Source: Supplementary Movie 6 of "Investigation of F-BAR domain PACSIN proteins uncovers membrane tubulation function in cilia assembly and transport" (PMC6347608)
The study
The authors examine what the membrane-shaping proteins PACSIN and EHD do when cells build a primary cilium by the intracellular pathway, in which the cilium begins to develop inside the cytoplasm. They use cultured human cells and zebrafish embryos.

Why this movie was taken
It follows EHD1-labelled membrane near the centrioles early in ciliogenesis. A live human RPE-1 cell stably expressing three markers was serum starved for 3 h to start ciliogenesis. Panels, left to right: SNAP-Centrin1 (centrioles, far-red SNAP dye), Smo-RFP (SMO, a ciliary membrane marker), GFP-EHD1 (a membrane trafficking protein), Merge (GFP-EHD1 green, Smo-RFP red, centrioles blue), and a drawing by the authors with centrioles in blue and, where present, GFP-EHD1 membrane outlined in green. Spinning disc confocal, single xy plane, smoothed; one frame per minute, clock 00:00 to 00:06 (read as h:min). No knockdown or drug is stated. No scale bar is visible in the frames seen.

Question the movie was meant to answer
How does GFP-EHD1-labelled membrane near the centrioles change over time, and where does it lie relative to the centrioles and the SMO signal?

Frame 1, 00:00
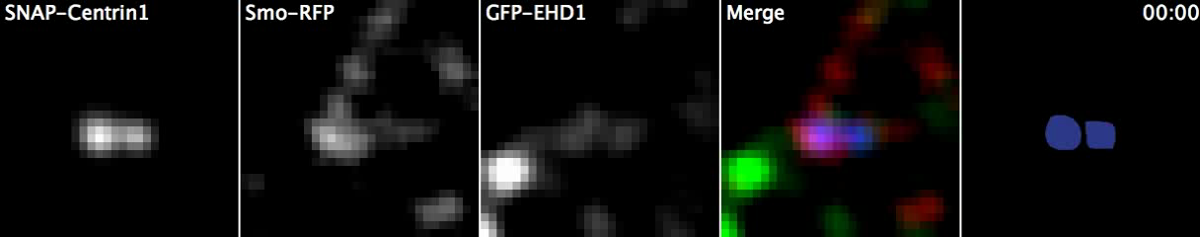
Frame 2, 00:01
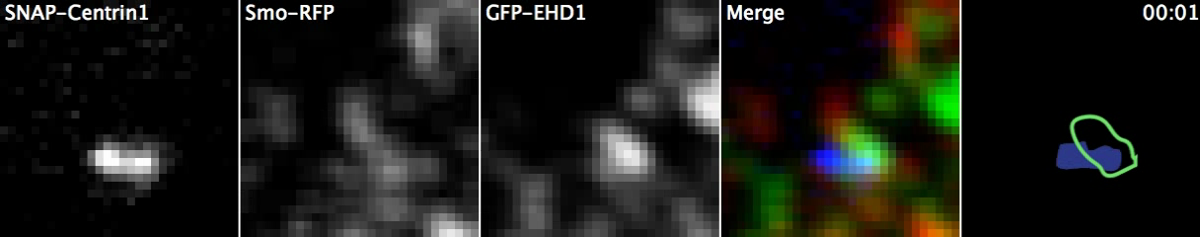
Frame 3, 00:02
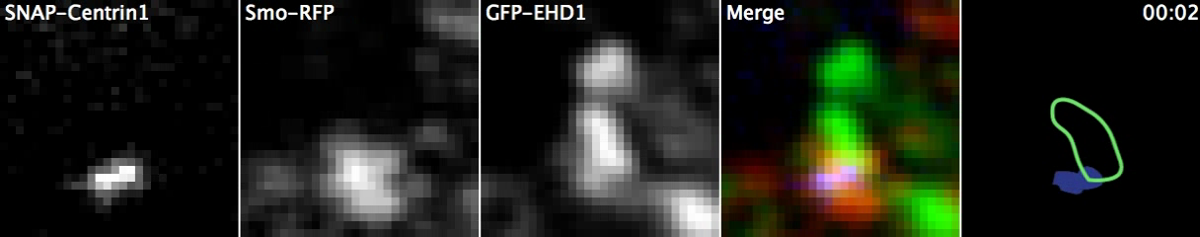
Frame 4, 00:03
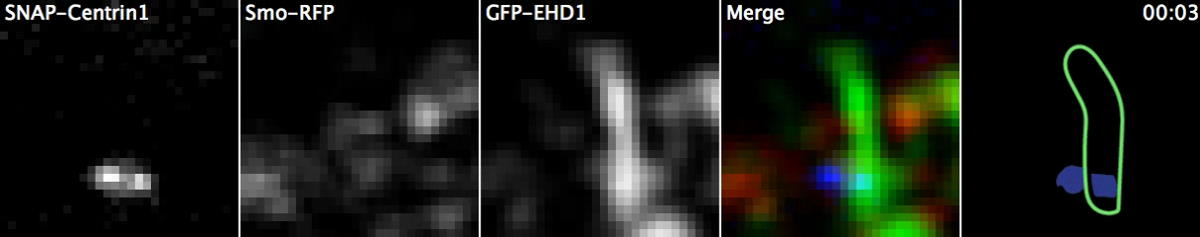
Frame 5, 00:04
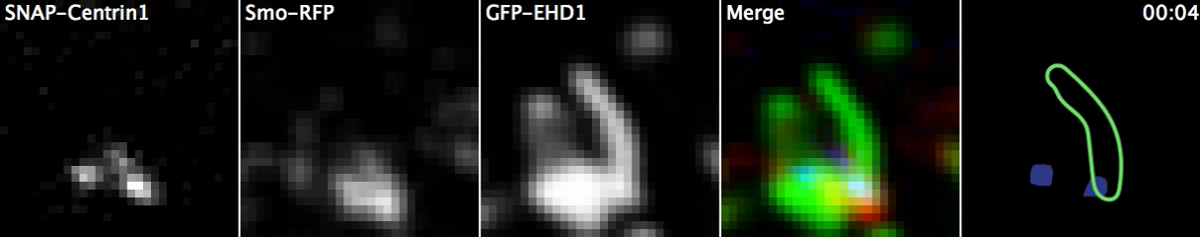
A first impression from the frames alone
The EHD1 tubule may lengthen by joining a second EHD1 compartment at its far end. Seen: at 00:02 a bright EHD1 body sits just past the projection's tip, outside the authors' outline, with dim signal between them. At 00:03 one continuous tubule about 1.7 times as long as the outlined projection fills that space, and no separate body remains. Inference: end-to-end fusion, or a single tubule whose neck was out of focus or poorly coated with EHD1 at 00:02. Either would mean that early centriolar tubules need not be drawn out only from the base. One plane and one-minute gaps leave this open.

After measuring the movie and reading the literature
Cilium membrane tubule appears in two pieces first
In one cell, one minute before a membrane tubule at the centriole looks continuous, it shows as two bright pieces in line that together already reach as far as the later tubule; whether they were one uneven tubule or two membranes that later joined cannot be told.

When a human cell starts a cilium inside its cytoplasm, EHD1-coated tubules run from the mother centriole. The authors read this movie as tubules that originate and grow from the centriole. The first reader saw a second EHD1 body beyond the projection at 00:02 and asked whether the tubule lengthens by joining it.

The tests that would decide this, three-dimensional continuity and content mixing, cannot be run on one published plane. What follows is one event in one cell.

Seen: the distal body is real. It peaks at 217 grey levels, the attached piece near 251, and the path between falls to 104, or 0.48 of the dimmer peak. One minute later the dip is only 0.77, and at 00:04 the tubule gives 0.97. The published figure shows the same bodies.

The growth claim needs correcting. The outline becomes 1.8 times longer, but the 00:02 outline leaves out the distal body. Centriole to farthest signal, the array is already as long as, or slightly longer than, the 00:03 tubule at all 4 thresholds. The gap filled; total reach did not grow.

Untested: why. I still lean to one unevenly labelled or partly out-of-plane tubule, but only at about 45%. The same cell line shows a bulb-tipped tubule on a thin neck and a beaded tubule, and electron microscopy shows continuous channels. Several results go against me. With gap rows hidden from the fit, two separate bodies predict 126 where 104 is seen, so no bridge is needed at 00:02; the same test does detect filling at 00:03, 182 against 160. Nothing lay at the distal site at 00:01. In Movie 1 a similarly deep neck preceded a true break.

Joining (30%) has its own difficulties: 0 of 2 movies opened show it, one of which could not, and the detached piece in Movie 1 stays apart through frame 16. A passing body or another tubule (25%) is also open, since many control cells make several tubules during imaging. In zebrafish, 1 still series has a faint speck beyond a tip at 100 s and continuity by 110-120 s, in projection. It resembles the pattern without deciding cause.

The reader's step that either main reading argues against growth from the base does not hold: a poorly coated neck is compatible with growth from the base before 00:02.

The closest opened papers report vesicle fusion with ciliary vesicles and pockets and EHD1-dependent fusion of docked vesicles, not joining at a tubule tip. The authors' own z-stack for 00:02 would be the cheapest next check.

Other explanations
A. End-to-end joining of a separate EHD1 compartment, including break and rejoin, about 30%. For: body in line with the tip, no bridge at 00:02, bridge at 00:03; EHD1 is linked to vesicle fusion. Against: 1 event, no contact frame, no content-mixing marker, 0 joinings in the Movie 1 frames inspected; the detached Movie 1 piece stayed separate in frames 10-16.
B. Unrelated body passing, or a different tubule in plane at 00:03, about 25%. For: about 1-2 stray bright bodies per frame and large rearrangement each minute; Supplementary Fig 7a shows many control cells of this line making 2 or more tubules during the time-lapse (30 min per Fig 8b legend), so identity across frames is not secure; the site was empty at 00:01. Against: alignment and equal reach. A crude area null gives 4% per frame, 18% over five tubule frames, so chance is not excluded.
C. Display artefact: unlikely. Fig 8e shows the same two bodies.

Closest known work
Nearest: PMC6347608 (opened; source) prints these frames and reads them as growth from the centriole. Left as new: only that the distal body exists and that the array already has full reach at 00:02, in 1 event.
PMC13189621 (opened in passages; EXOC6A, RPE1): vesicles move to and fuse with ciliary vesicles and ciliary pocket; a tubule extends and retracts; tubular pieces are released. Differs: other marker; no joining at a tubule tip in the passages read.
PMC13408954 (opened in passages; FIB-SEM): EHD1-dependent fusion of docked vesicles into C-shaped tubular and toroidal vesicles, with tubules and channels extending. Differs: fusion is at distal appendages, inferred from static EM.
PMC4214196 (not opened; listing): EHD1 in recycling-tubule vesiculation.

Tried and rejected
Outline growth (1.8-fold) as lengthening: rejected, whole array does not lengthen. Gap signal as proof of a bridge: rejected. Saddle depth as a fusion test: ambiguous, see Movie 1. Integrated EHD1 in a fixed box as a conservation test: 17286 at 00:02, 13616 at 00:03; not usable because display scaling and focus per frame are unknown. SMO as a discriminator: absent from both body and tubule, so it does not separate the readings. Movie 1 frame 11 endpoint fell off the fragment, value 0.22 not used. Frame 6 two-peak control fell on a shoulder; along the path its dip is 94 against 127. Saturation or repeated frames: rejected.

